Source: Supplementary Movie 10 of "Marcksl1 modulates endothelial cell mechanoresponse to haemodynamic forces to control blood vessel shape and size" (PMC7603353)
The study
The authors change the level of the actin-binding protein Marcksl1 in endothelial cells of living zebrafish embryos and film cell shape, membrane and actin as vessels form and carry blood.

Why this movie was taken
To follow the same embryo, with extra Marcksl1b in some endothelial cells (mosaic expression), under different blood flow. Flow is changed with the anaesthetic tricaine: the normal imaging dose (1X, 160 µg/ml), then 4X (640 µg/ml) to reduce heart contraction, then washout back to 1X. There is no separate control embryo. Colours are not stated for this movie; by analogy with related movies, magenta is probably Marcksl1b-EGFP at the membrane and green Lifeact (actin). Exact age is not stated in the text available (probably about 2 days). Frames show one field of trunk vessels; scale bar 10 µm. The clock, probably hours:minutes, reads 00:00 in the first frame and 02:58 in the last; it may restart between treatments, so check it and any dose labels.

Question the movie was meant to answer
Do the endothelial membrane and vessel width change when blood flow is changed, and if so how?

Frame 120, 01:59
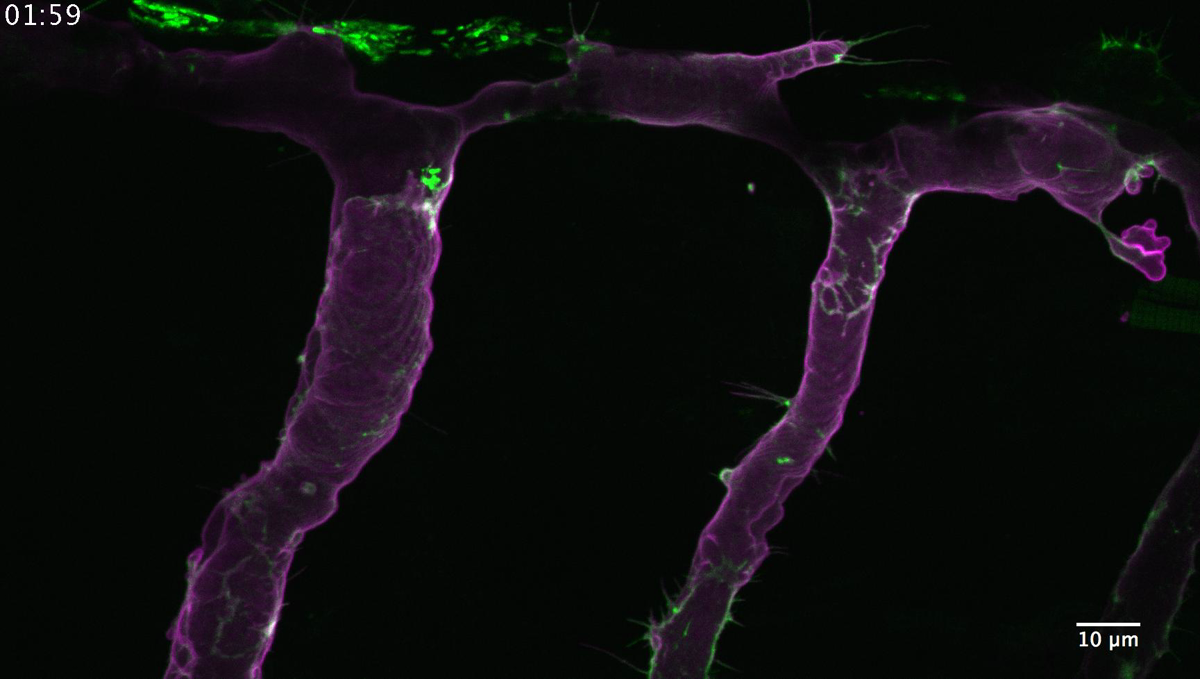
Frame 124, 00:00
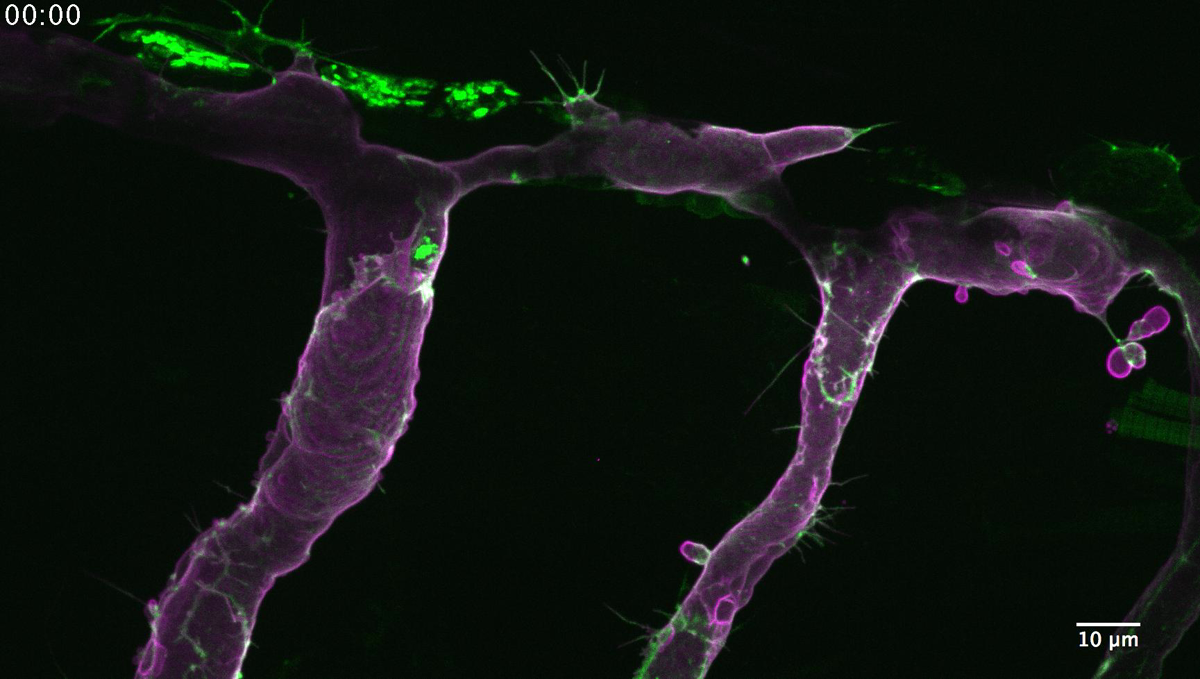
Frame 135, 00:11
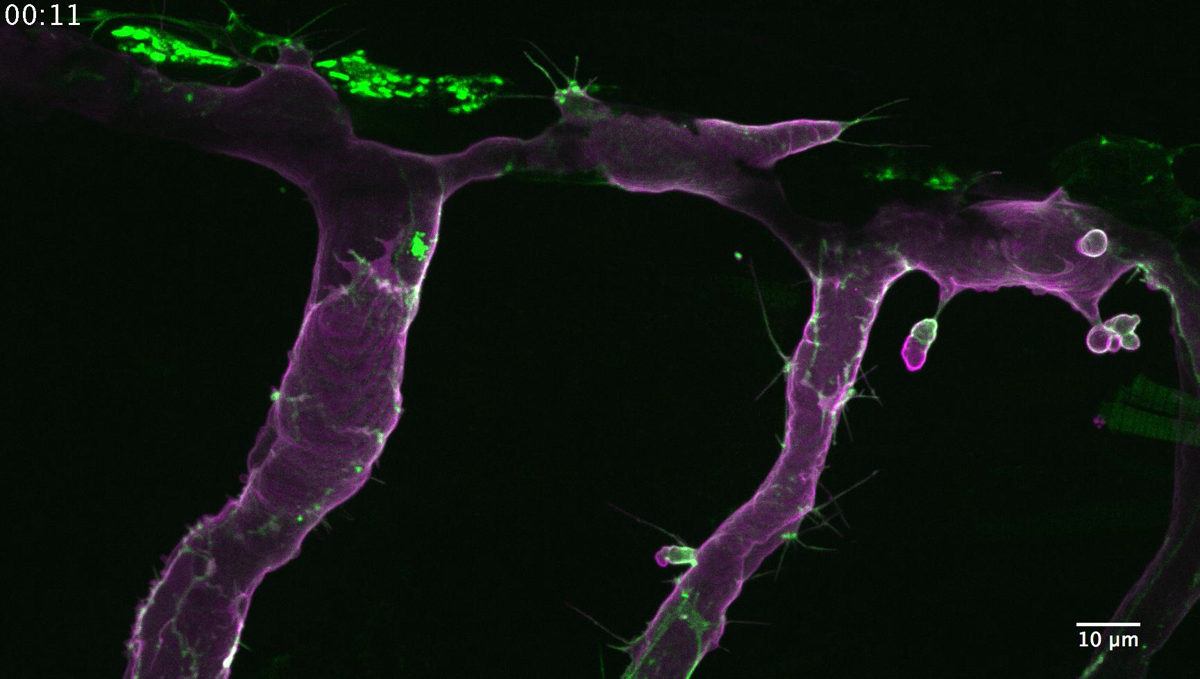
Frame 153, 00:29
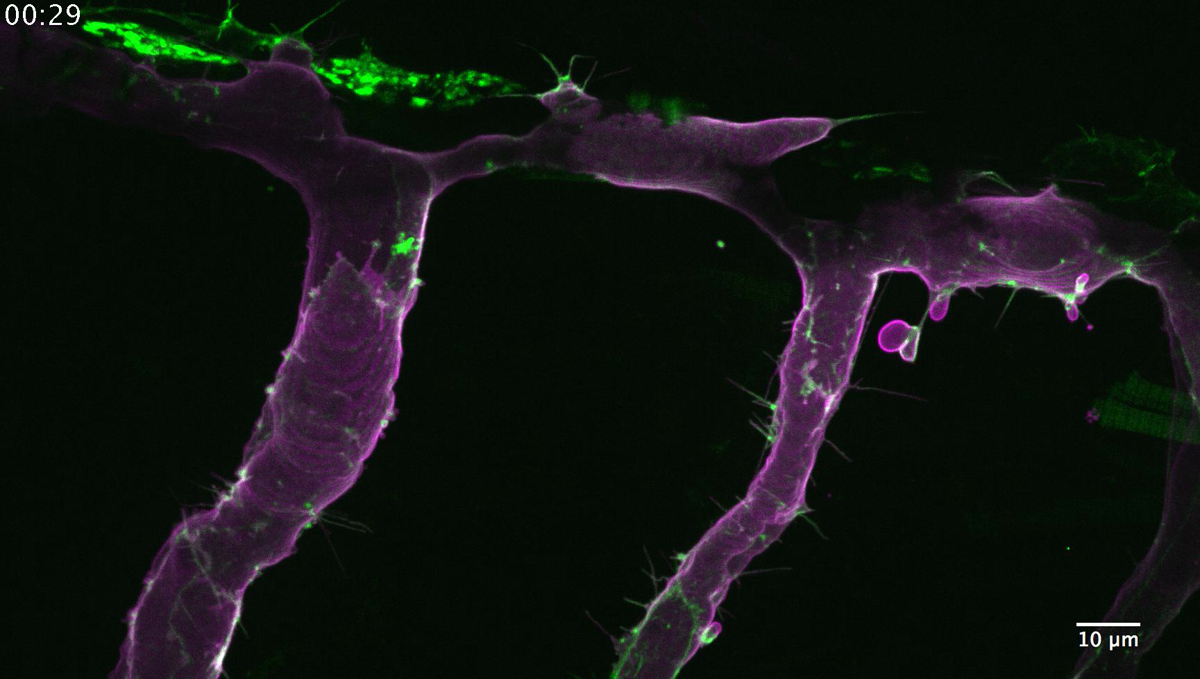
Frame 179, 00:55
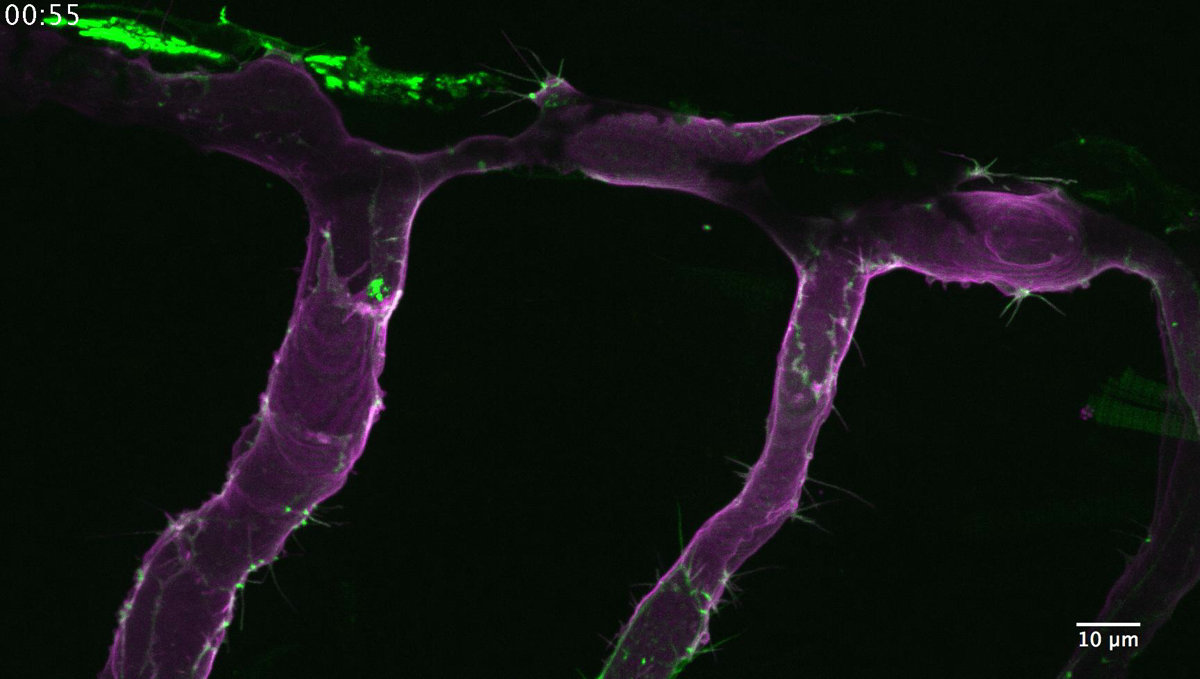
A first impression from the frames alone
Volume seems to slosh between two lobes of one bleb within a minute. At 00:29 a large, round, actin-poor lobe sits beside a collapsed Lifeact-lined lobe. One minute later the Lifeact-lined lobe is full again and the actin-poor lobe is smaller and longer. The notes recorded only the first half (fluid possibly squeezed out); the next frame suggests it can flow back. If real, the lobes are hydraulically connected and a Lifeact-coated lobe is not simply a bleb being permanently retracted. Chains of blebs would then behave like linked pressure chambers, which may be why tip lobes recur while older ones are contracting.

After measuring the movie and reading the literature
Bleb lobes probably share fluid; back-flow unproven
One stalked, plasma-filled blister on a zebrafish blood vessel changed its lobes within a minute while its outline area stayed similar, and a faster movie of one other blister suggests new lobes take over the contents of old ones, but flow back into a collapsed lobe was not shown.

What is missing comes first. Showing exchange needs lobe volumes in 3D, a tracer crossing between lobes, and frames fast enough to follow each lobe. The deposited movie is projected at one frame per minute, so none can be done here, and the rough constant-sum test on frames 153-154 fails in volume (81 then 104 µm³).

The source paper shows that Marcksl1-induced basal blebs are plasma-filled, gain actin before retracting, and make secondary blebs where actin is thin. Its figure for this experiment plots bleb numbers and vessel width only.

The shape change is real in one bleb: at 153 a round actin-poor lobe beside a narrow actin-lined one, at 154 a smaller actin-poor lobe beside a broad actin-lined body, with no splice. Whole projected area stays between 32.1 and 34.6 µm² over frames 150-155.

Frame 152 suggests another story. The lower lobe was then actin-poor with a small bulge on its left; a minute later it is narrow and actin-lined, and a large lobe occupies the bulge's place. The 'collapsed' lobe looks like an emptied former lobe. At 154 the actin-lined body may be the former round lobe, although nearest-position matching favours the reader's pairing. In one Movie 6 bleb the actin-poor region overlaps itself by only 0.27 after 60 s, so identity is uncertain.

Movie 5 gives one clear case. A membrane ring moves tip to base; the part beyond grows from 53 to 120 µm² and the part behind falls from 92 to 16, total 136-149, and a second ring follows. The anticorrelation is largely forced. The total also dips about 9% and recovers while the neck is open, so vessel exchange is possible, and the bleb is nearly static later. Movie 6 does not repeat it: the new bud grows while total area rises from 7.3 to 8.9 µm² and the actin-rich area does not fall. Constant-area transfer is thus 1 of 2 movies; refilling of a collapsed lobe is 0 of 2.

I conclude that fluid sharing between lobes is likely (about 75%), and that frames 153-154 more probably show a relay (about 60%) than back-flow (about 15%), projection (about 15%) or vessel exchange (about 10%). Contraction as the cause is inferred. Constant-volume redistribution during blebbing is known from zebrafish germ cells (PMC6391022); what is left is a repeated ring sweep in one plasma-filled bleb. Fast 3D imaging of membrane, actin and dextran would decide.

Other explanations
1. True back-flow into the same Lifeact-lined lobe (reader), about 15%. For: nearest-position matching. Against: history in 152 and 155; fast turnover of actin pattern in 1 Movie 6 bleb; 0 refilling events in the consecutive frames viewed (Movie 5 frames 91-105, Movie 6 frames 1-16 and 34-49), which is only two blebs.
2. Rotation, tilt or overlap in a projected stack as the main cause, about 15%. For: centroid shifts and unbalanced volumes. Against: the bulge already present in 152 and the later three-lobed shape. Not excluded without 3D.
3. Exchange with the vessel through the stalk as the main cause, about 10%. For: the transient rise at 154, open neck in the Movie 5 bleb, growth with rising total in Movie 6. Against: area is back to 32.1 µm² at 155 and the stalk is thin; patency untested.
4. Splice, duplicate or noise: under 1%.

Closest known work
Nearest opened: PMC6391022 (passages): zebrafish germ cells; bleb inflation by redistribution at unchanged cell volume while other regions retract. Same principle; there it is cytoplasm in a whole cell, here plasma in a multi-lobed endothelial bleb. 
PMC7603353 (source, opened): same blebs, plasma filling, secondary blebs, actin-led retraction. Left as new after both: only the repeated tip-to-base ring with lobe-to-lobe transfer, in one bleb.
PMC4632591 (abstract only): model of cortex-led bleb retraction; no linked lobes in the abstract.
PMC8445475 (abstract only): pressurised microlumens exchanging fluid; coarsening, not succession.
PMC9944300 (abstract only): inverse blebs and giant vacuoles in endothelium.
A search for travelling or circus-movement blebs returned no direct match; it covers open-access titles and abstracts only.

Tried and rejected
Watershed splitting of lobes failed (one object in most frames), so lobes were split by hand. Tracking before frame 150 failed where the bleb met its neighbour. A first Movie 5 segmentation included vessel and jumped in area; replaced by a cut at the neck. Movie 6 as a second constant-total case was dropped because its total rises during the event. The idea of a nearly sealed bleb recycling its contents was dropped because the Movie 5 neck is filled during the sweeps and the bleb is nearly static later. Dextran dimming was not used to infer sealing: the reference was unsuitable and bleaching was not separated.

